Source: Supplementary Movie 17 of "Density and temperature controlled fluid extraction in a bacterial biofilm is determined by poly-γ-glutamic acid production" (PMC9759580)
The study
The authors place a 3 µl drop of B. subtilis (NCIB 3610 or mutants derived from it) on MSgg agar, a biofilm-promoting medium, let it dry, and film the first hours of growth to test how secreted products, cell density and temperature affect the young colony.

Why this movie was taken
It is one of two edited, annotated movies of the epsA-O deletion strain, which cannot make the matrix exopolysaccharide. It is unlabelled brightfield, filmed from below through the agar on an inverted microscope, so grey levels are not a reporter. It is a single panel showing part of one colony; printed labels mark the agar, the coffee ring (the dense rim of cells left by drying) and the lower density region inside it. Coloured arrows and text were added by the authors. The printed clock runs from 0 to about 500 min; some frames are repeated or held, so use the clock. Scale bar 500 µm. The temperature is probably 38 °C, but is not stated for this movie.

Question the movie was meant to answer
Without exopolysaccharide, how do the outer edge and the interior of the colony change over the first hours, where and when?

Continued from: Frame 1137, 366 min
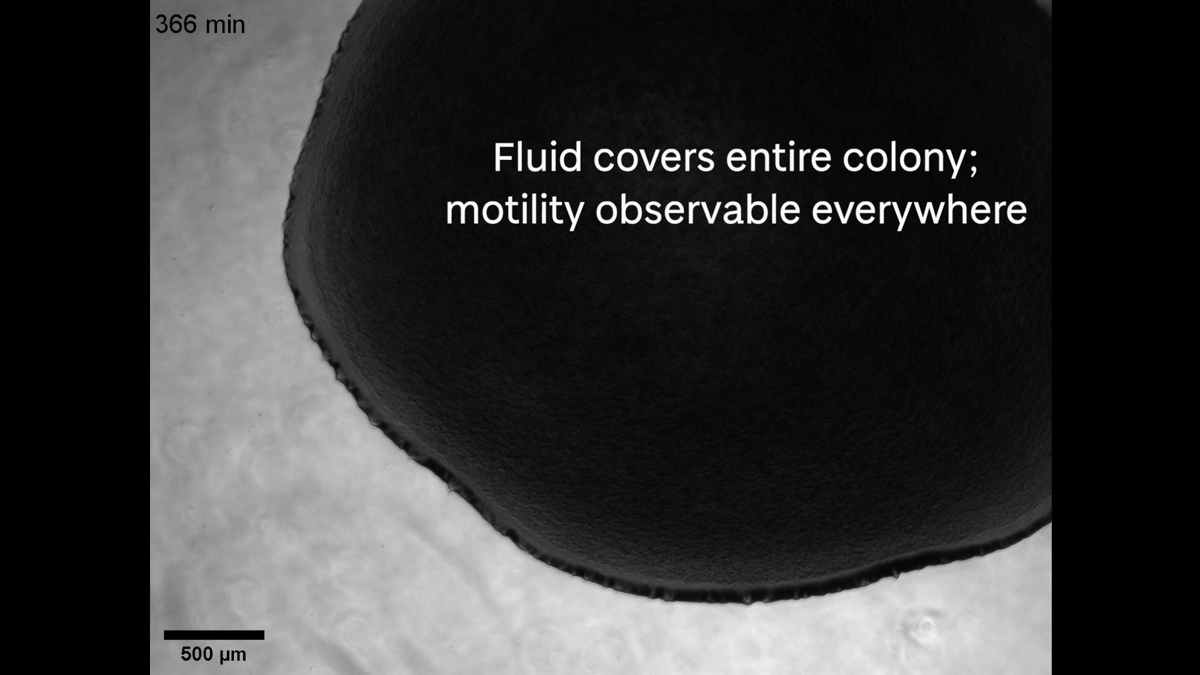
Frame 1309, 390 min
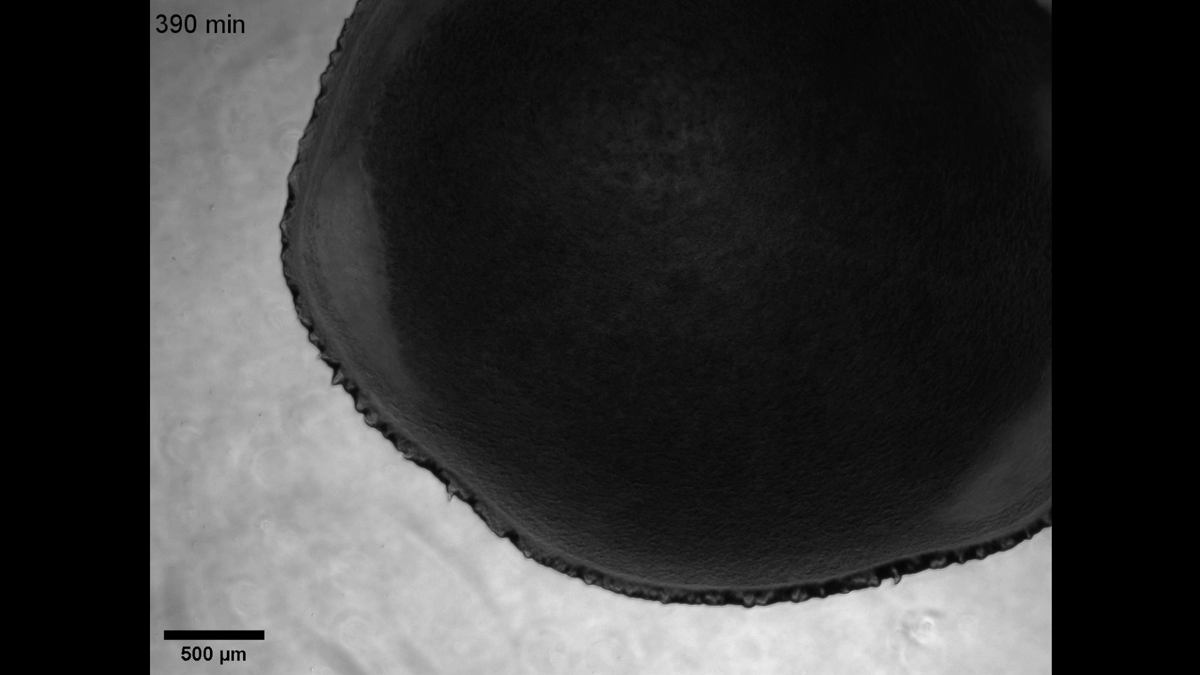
Cells just inside the colony's margin are switching from moving to still, and this state is spreading inward through the wet dome. By 378 min faint pale bands lie at the two sites the authors mark as nucleation of a motility-arrest front, the left one centred some 250–300 µm inside the edge. By 390 min these are smooth, paler zones; the left one reaches about 550 µm in from the edge and well over 1 mm along it, with a sharp boundary against the finely grained interior. Texture in the left zone now persists between views 2 min apart, while everything farther in is still replaced, so the paling does coincide with lost movement. A flatter surface or settled cells could cause the paling itself, though thinning fluid could also contribute.

Starting at separate places and spreading suggests a local threshold, such as oxygen depletion cutting power to flagella, a signal, or crowding. In B. subtilis biofilms, EpsE acts as a clutch on the flagellar rotor, but it is encoded within the eps operon (PMC3000366) deleted here, so neither it nor exopolysaccharide is needed for this arrest.

The edge bumps sharpen into closely spaced teeth with little overall advance, supporting local unpinning.

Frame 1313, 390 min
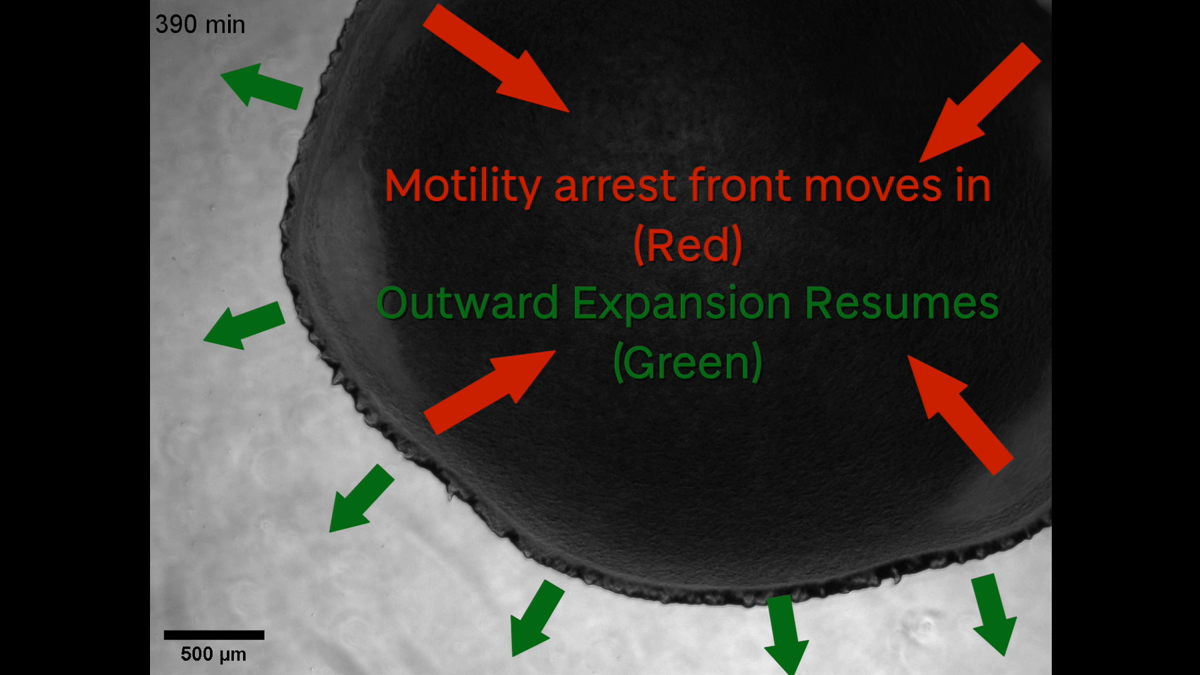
The colony has not changed, because the clock is held at 390 min: the pale zones inside the margin, the grainy interior and the toothed edge are all as they were. The authors' statements that motility arrest moves inward while outward expansion resumes are therefore mostly claims to test in what follows; so far the arrested zones have appeared and widened, but the edge has barely advanced.

If arrest is a travelling front, the separate pale zones should merge along the margin and close on the centre. If expansion resumes, the teeth should push onto bare agar, by fluid unpinning with surfactin's help or by growth near fresh nutrients. The two could be linked if settling cells thicken the margin, but shared timing would not prove it.

I earlier offered oxygen depletion as a trigger; it now seems less likely, since a thin margin should be better aerated than the dome's centre, unless cells are denser there.

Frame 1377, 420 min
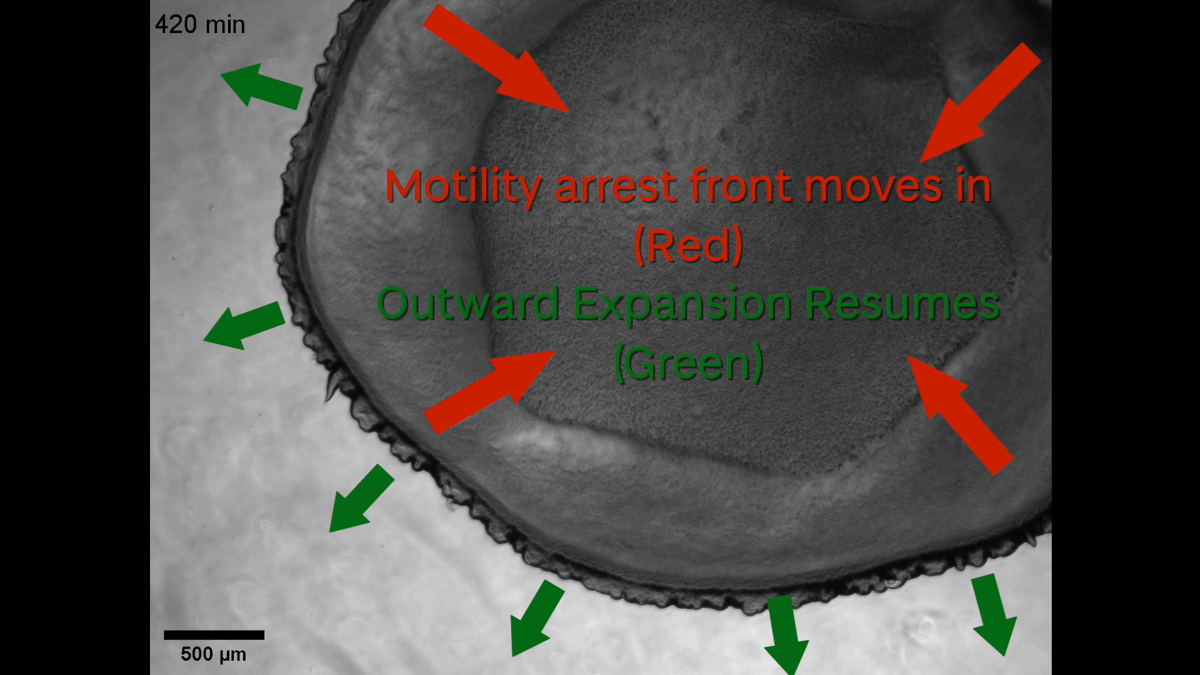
Motility arrest is now travelling as a collective front toward the colony's centre. A third still zone appears at the lower margin by 396 min, and by about 404 min the zones have merged into one band along the visible margin. On the left it widens from about 550 to 1050 µm, roughly 16 µm/min and perhaps slower after 410. That is far too fast for growth and favours neighbouring cells triggering one another, or a diffusing signal, over independent switching.

The paler band does report lost movement: texture persists behind its edge, while just ahead the grain is still replaced within 2 min. From about 410 min a thin dark line marks much of the front, so arrest may coincide with a step in surface height or cell packing. The interior ahead also pales and coarsens but keeps stirring. The exceptions are dark clumps near its centre, which stay in place from about 412 min, so a few cell groups probably settle before the front arrives.

The margin's teeth swell into scalloped lobes, advancing only about 25–40 µm. Expansion has resumed, but far more slowly than arrest spreads, probably through local unpinning plus growth, without exopolysaccharide.

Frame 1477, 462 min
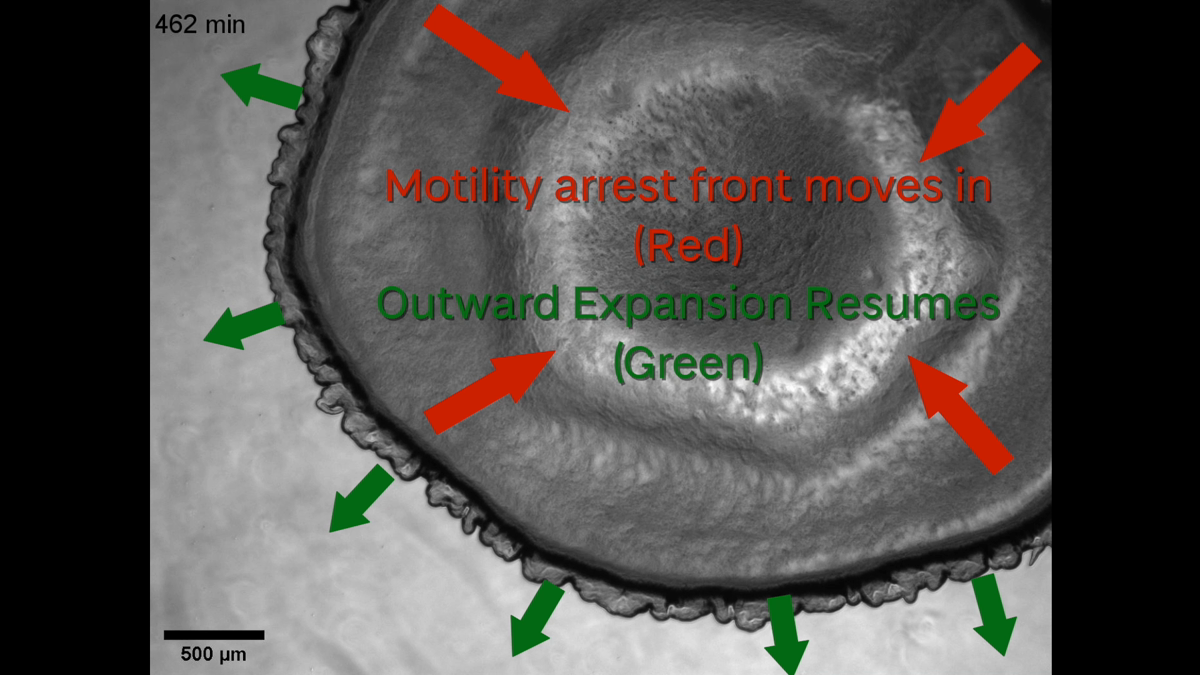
Movement now stops across the remaining centre almost together rather than being swept by the front. At 420 min the grain there is still replaced within 2 min, but by about 426 roughly half the pattern persists and by 432–436 most of it does, over an area some 2 mm wide. The whole central pool has therefore probably reached a shared threshold, such as loss of oxygen or fluid, or a signal that had already spread; a front at 16 µm/min would have needed about an hour.

A second, slower change then follows in largely stilled cells. From 426 min the line marking the front is replaced by a broad dark trough that stays roughly in place, with a bright rim inside it. This rim breaks into beads by 440 min and a mottled, dark-spotted band by 448, which widens inward and leaves a dark centre about 1.4 mm across. Local thinning between settled clumps could produce the mottling, though a curved surface focusing light could too. The centre's coarser wrinkles still shift a little over 10 min, so slow rearrangement continues there.

Outside the dark rim, lobes grow into a thin, scalloped fringe about 100–150 µm wide. The edge gains about 65 µm, somewhat faster than before, so expansion continues without exopolysaccharide. Growth and wetting could both contribute.

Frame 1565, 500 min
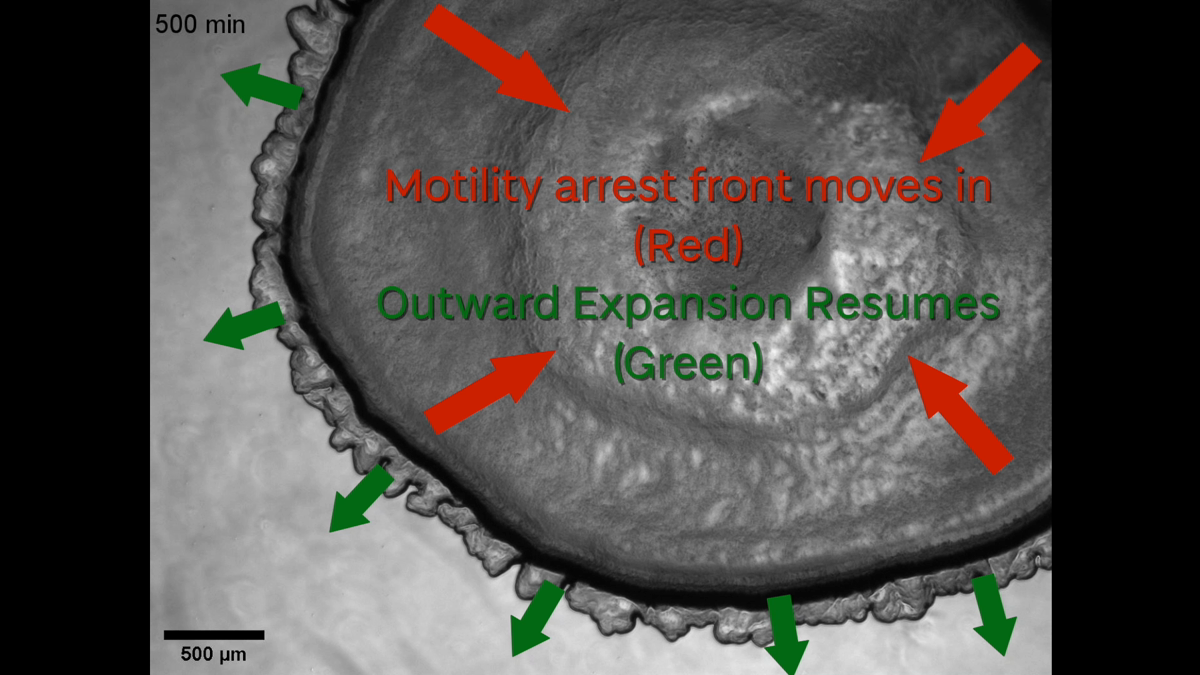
The bright, spotted band is still closing on the colony's centre when the movie ends, but it is a late change in a population that has already largely stopped moving. The dark centre shrinks to about 0.9 mm across, its boundary moving inward at a fairly steady 6 µm/min or so, less than half the speed of the arrest front. Texture inside it changes slightly more over 10 min than texture outside, so the band probably marks cells packing down, or fluid draining, after arrest. A sharp crease appears on one flank of the centre after about 488 min, probably a step in surface height.

On the opposite side the band fades to even grey, so mottling is a passing stage. The trough persists in part, and pale streaks strengthen outside it, perhaps as fluid drains between packed cells.

At the margin, the fringe gains another 75 µm or so, about 2 µm/min, as its lobes enlarge and round; on the left flank the dark rim also shifts outward. Growth, wetting or both could drive this. In another study at 30 °C, a strain lacking the exopolysaccharide gene epsH spread from its coffee ring at 0.74 µm/min, against 4.25 in the parent (PMC9486643), so slow expansion without the polymer is expected. This colony has filled, flooded, stirred, stilled from the margin inward and begun to expand again; single swimmers were never resolved.

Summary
A dried drop of *B. subtilis* lacking exopolysaccharide grows, draws water, stirs its cells and then falls still. Growth fills the sparse interior from the margin (about 70 min) to the centre (about 90 min), and a second smoothing follows everywhere about 42 min later, while the coffee ring thickens. Between 148 and 164 min the dense ring floods, probably with agar water drawn by osmotically active products. From about 182–190 min cells in the ring visibly rearrange. Fluid advances inward at about 15 µm/min while the outer edge stays nearly pinned. From about 222 min radial fingers form behind this front, suggesting loosely bound cells carried by flow, perhaps driven by surfactin. The film closes over the centre at about 292 min, the fingers vanish within some 5 min, and texture is then replaced within 2 min almost everywhere. The edge roughens from about 330–338 min. Stilled zones start inside the margin at 378–390, merge by about 404 and move inward at about 16 µm/min; at 420–436 the remaining 2 mm centre stills almost together. A slower bright band then closes in, leaving a dark centre about 0.9 mm across at 500 min, while a lobed fringe grows outward.

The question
The movie answers this partly. The edge advances slightly during early growth, is nearly still from about 200 to 340 min, then roughens and extends a scalloped fringe to 500 min. The interior fills first, floods from the margin inward, develops fingers (246 min) and is fully covered by about 292. It stirs until movement is lost from the margin inward (390, 420 min) and then throughout the centre (by about 436). Exopolysaccharide is therefore not required for these changes. The movie cannot show what its loss alters, because there is no wild-type panel and this is part of one colony. In another annotated movie of the study, whose strain is not stated here, flooding is slower and rearrangement stays within the ring, so colony-wide stirring may depend on the missing polymer; that needs a matched control. Movement was judged from texture replaced between views, so swimming cannot be separated from flow.

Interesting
The interior smooths twice, 42 min apart, and in places a third time 20–25 min later. Layers completed by cells doubling about every 42 min would give these intervals. I am sure of the timing and moderately sure of the cause. Confocal imaging of layer number with cell counts would test it.

The fingers keep a spacing of roughly 100–140 µm as their circle shrinks, hold their places, then vanish once the film closes. This suggests that flow sets a preferred width and must be sustained. I am moderately sure. Tracer beads, and *epsA-O* strains also lacking *srfAA* or *hag*, would separate flow, surfactin and swimming.

Arrest travels as a front for the outer millimetre, but the centre stills almost at once, before the bright band crosses it. Two causes may act: neighbour-to-neighbour or diffusing triggering at the margin, and a shared oxygen, fluid or signal threshold in the centre. I am sure of the timing, not the cause. Imposing oxygen levels, cutting the agar ahead of the front, or adding spent medium locally while tracking cells would help.

The edge roughens 40 min or more before the pale zones appear, so renewed expansion may not need arrest. Tracking sparse fluorescent cells at the margin while measuring edge position would test it.

